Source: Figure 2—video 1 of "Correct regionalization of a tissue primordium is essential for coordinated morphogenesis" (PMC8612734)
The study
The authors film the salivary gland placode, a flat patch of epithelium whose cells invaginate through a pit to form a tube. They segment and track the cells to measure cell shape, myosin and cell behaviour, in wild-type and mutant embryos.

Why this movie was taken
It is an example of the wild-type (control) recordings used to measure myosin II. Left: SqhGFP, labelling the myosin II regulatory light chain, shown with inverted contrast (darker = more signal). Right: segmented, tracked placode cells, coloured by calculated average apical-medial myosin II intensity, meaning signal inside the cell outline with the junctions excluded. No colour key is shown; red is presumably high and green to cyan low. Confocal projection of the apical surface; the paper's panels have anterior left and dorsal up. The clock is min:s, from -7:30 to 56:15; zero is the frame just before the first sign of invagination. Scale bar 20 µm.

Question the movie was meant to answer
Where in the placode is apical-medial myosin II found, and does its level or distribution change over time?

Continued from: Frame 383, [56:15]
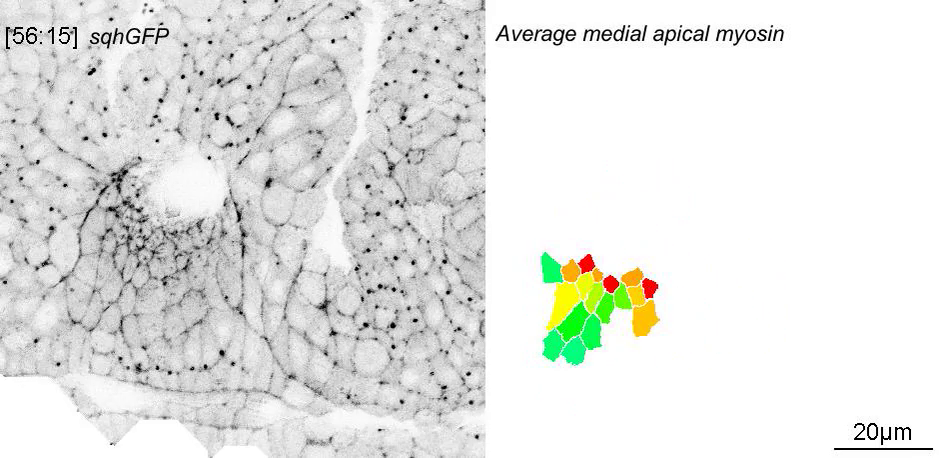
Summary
The salivary gland placode makes a tube by feeding a flat epithelium through an off-centre pit. Medial actomyosin probably shrinks each apex as its cell approaches, while junctional myosin and the boundary cable tension the surrounding sheet. At -7:30, before any bending, medial SqhGFP was already raised in many dorsal-posterior cells. Those cells shrank from about 16 to 12 µm² by time zero, formed a coherent contractile cluster by 03:45–05:00, and drew in dorsal and anterior neighbours by 10:00. A pit was clear by 13:45. As posterior cells disappeared, the high-medial domain became a crescent anterior and ventral to the pit (17:30–20:00), then thinned, re-formed (32:30) and split repeatedly. The mouth widened unevenly to about 16–17 µm from 42:30; brief readings of 22 µm at 51:15 and 53:45 probably include rim tissue dipping below the imaged layer. Far-anterior and ventral cells mostly stayed large and low. By 56:15 only about 18 of roughly 126 cells were still tracked, but a belt of small, myosin-rich apices next to the mouth was visible and untracked, so invagination was incomplete. Constriction, entry and recruitment thus ran together.

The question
Medial myosin is highest in cells about to internalise. It is biased to the dorsal-posterior region before invagination (-7:30, about 17% of tracked cells high), intensifies and spreads there (10:00, 38%), then follows the pit as a crescent (32:30) that later breaks up in the map (47:30, 56:15). Between 10:00 and 50:00 about 30–50% of tracked cells are high although the tracked total falls fourfold, so cells are replaced within a maintained domain. Single cells followed toward the mouth agree: 30 of 34 were high more often within 9 µm of its edge than beyond 12 µm, whereas cells that stayed far were almost never high. Before time zero, high cells shrank about 2% per minute and other cells hardly at all. The movie answers clearly for distribution, but only partly for level: there is no colour key, constriction can concentrate existing myosin, junctional or cable signal may leak into outlines, and from about 20:00 the map stops several micrometres short of the mouth. It shows one embryo and does not test cause.

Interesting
1. Central-anterior cells often had strong junctional but low medial SqhGFP, with junctional lines that broke and re-formed. The pools are probably regulated separately (fairly confident). In other placodes medial myosin also dominates near the pit and junctional myosin further away, where short cables shrink into rosettes (PMC6089598); whether these lines drive neighbour exchange is unresolved here. Tracking exchanges and cutting single junctions could test this.

2. The boundary cable was uneven and changeable: strong posteriorly at 10:00, close against the pit at 32:30, with a dorsal stretch that faded at 47:30 and re-formed by 48:45–50:00. Laser cuts show that it is under tension in other embryos (PMC3562440). It may hold the margin while tension or myosin turnover varies locally (moderate confidence). Cuts at different positions and times, plus FRAP of SqhGFP, could separate these.

3. High-medial cells rose and fell in groups, but medial myosin here is known to cycle every 2–3 min (PMC4064686), so 75 s sampling barely resolves a pulse. What persists is the state: a high cell was still high about three times in four, whether one frame or 10 min later. Neighbours may share pulses, or tension from constricting cells may recruit the next row (low confidence). Faster imaging could measure the lag between neighbours; ablating rim cells, or optogenetically activating Rho in a few, would test whether tension triggers recruitment.

